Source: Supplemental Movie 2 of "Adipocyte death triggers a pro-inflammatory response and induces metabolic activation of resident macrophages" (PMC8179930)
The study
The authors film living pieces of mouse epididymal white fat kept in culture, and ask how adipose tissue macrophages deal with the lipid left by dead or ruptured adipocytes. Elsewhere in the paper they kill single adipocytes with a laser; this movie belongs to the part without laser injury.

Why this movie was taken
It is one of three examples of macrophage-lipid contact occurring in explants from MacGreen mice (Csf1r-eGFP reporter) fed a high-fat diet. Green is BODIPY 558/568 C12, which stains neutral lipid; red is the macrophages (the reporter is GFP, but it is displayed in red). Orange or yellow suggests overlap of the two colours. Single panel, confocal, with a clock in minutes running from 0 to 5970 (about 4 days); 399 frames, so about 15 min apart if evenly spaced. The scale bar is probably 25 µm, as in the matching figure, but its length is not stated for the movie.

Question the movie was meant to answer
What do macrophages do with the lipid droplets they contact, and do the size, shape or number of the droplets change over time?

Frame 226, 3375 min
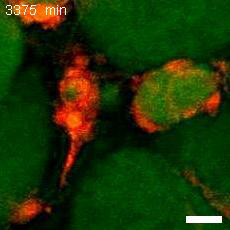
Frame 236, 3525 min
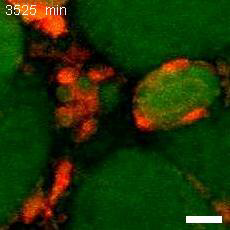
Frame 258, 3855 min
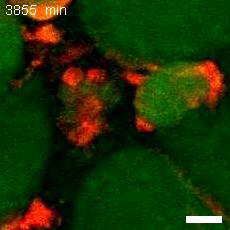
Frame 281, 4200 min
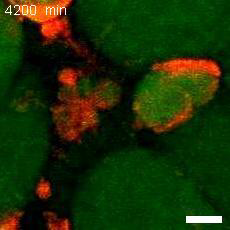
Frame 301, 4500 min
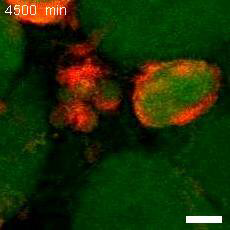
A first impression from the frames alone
The larger body is repeatedly notched and lobed, yet always returns to one body. Seen: reporter-overlapping seams, ovals and notches at about 3240, 3375, 3630, 3750, 4200, 4350, 4590 and 4965 min, each gone within hours, often within about one. Before about 2000 min the interior was mostly smooth, so this behaviour starts late. Notches in the outline argue for real deformation in at least some cases. Inference: macrophages press cups into the oil and surface tension, or an intact adipocyte surface, restores it. This could be abortive division with a size or surface-state limit. Thin contours alone could be edges of lamellae lying over or under the lipid.

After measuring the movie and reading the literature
Immune cell films sweep over a fat remnant
In one film of living mouse fat, thin edges of immune cells keep appearing and vanishing across one large leftover fat body, giving it a lobed look for an hour or less at a time, but in the filmed slice it was never seen to split; whether the cells really pinch the fat is not settled.

First, what failed. The claim of real pinching needs outline notches that are commoner when lobes are seen, and 3D shape. The first came out weak and the second cannot be tested here. Notches are not enriched in frames 217-336, and they occur in 11 of 12 hand-picked lobed frames but also in 7-8 of 12 unlobed ones. Nor does the behaviour switch on late: long contours occur in 24% of frames 1-133, 41% of 134-216 and 41% of 217-336. These detectors are imperfect. Everything concerns one lipid body in one slice.

When a fat cell dies it leaves lipid often larger than any macrophage can swallow. The source paper sorts outcomes into whole uptake, fragmentation, or a standing crown of macrophages. In this movie the marked left drop is the fragmentation example; the larger right body, about 42 µm if the bar is 25 µm, is not discussed.

That body is busy. Thin reporter-positive contours cross it and divide its image into rounded lobes, clearest at frames 217, 226, 243, 251-253, 281, 304-311 and 315. By eye, a contour meets an outline notch in 7 of 12 lobed frames. Most patterns last one to a few frames: 305 is smooth, 306-307 show a right lobe, 308 a left one, 310 a small right one. Lipid area never falls appreciably and no lobe is seen to leave.

The contours are not cuts through the oil. After correction for colour leak, 7 of 7 strong seams lose 4-18% of green, and the average seam almost none. Gaps between true fragments of the left drop lose 28% or more, and an artificial full-depth sheet one pixel wide loses 23%. The exact loss depends on the leak assumed.

The best account is that the contours are edges of macrophage films or cups. In 1 of 3 other movies, Movie 3, a single macrophage spreads a round rimmed film on a large lipid body for about five hours and withdraws, leaving it whole and without pinching its outline. Whether the Movie 2 films indent the oil or merely cover it is about an even bet. Force, purpose and surface tension are all inference.

The paper does not report this in what I examined (Fig. 1, text passages, the supplementary document). Nearest opened work is PMC8585483, where cultured macrophages squeeze soft beads into dumbbells and release them. What is left as new is the tissue setting and repetition on a large natural remnant. A z-stack series with an actin or myosin marker would decide.

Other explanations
1. Flat films over or under an undeformed surface, with outline notches from macrophage bodies or slice position: about 45%, as likely as real pinching. For: green nearly flat at seams; notches no commoner late and common in unlobed frames; Movie 3 rim lies inside the outline. Against: by eye, green-outline notches where rims end in 243, 306, 307, 310.
2. Full septation in the slice with re-fusion: under 10%. For: strongest seams lose 16-18% of green. Against: real gaps lose 28% or more, injected 1 px sheet 23%; no separated lobe persists.
3. Two touching lipid bodies from the start, macrophages moving in the cleft: about 10%. For: two similar lobes recur. Against: seam position and curvature keep changing; frame 69 looks undivided.
4. Focus or sample drift as main cause: under 15%. For: single plane over 4 days. Against: pattern changes every 15 min while neighbours look steady by eye (drift not measured).
5. Compression or display artefact: under 5%. Noise texture and colour leak are real, but arcs are smooth and continuous with crown cells.

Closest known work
Nearest, PMC8585483 (opened by passages): macrophages squeeze soft beads without finishing, giving dumbbells; about 14% attempted partial eating, about 24% sudden release with recoil. It also cites red cells squeezed into lobes by two macrophages. Same: lobes and recovery. Differs: cultured cells, antibody-coated gel beads, force and 3D shape measured. Left as new here: only the setting, repeated short-lived rimmed films and apparent lobing on one roughly 42 µm natural lipid remnant in tissue, without proof of constriction.
PMC8179930 (source, opened): same movie; reports fragmentation of the neighbour and stable crowns, not reversible lobing.
PMC4878183 (opened by passages): actin-rich protrusions and sealed digestive compartments on dead adipocytes, with uptake of pieces; contact films are therefore expected. Reversible pinching not found in the passages.
PMC12848297 (keyword passages only): same tissue, lysosomal exocytosis; only a reference matched.
PMC3022777 (abstract only): force at the neck of two-lobed particles, Dictyostelium.
PMC12716991 (abstract only): target tension decides nibbling or whole engulfment.

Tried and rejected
Solidity and hull depth of the green mask: dominated by the touching upper adipocyte and bright macrophages. First ridge detector: missed arcs visible at 304 and 306-308; replaced in a check, still incomplete. Union-of-colours outline: counts protruding macrophages as notches; not usable. First left-body control did not show the expected green loss at gaps; replaced by peak-to-saddle profiles. Long-axis kymograph: no seam could be tracked as a line. Not supported: seams as division planes; onset only after 2000 min; statistical enrichment of notches in frames 217-336.

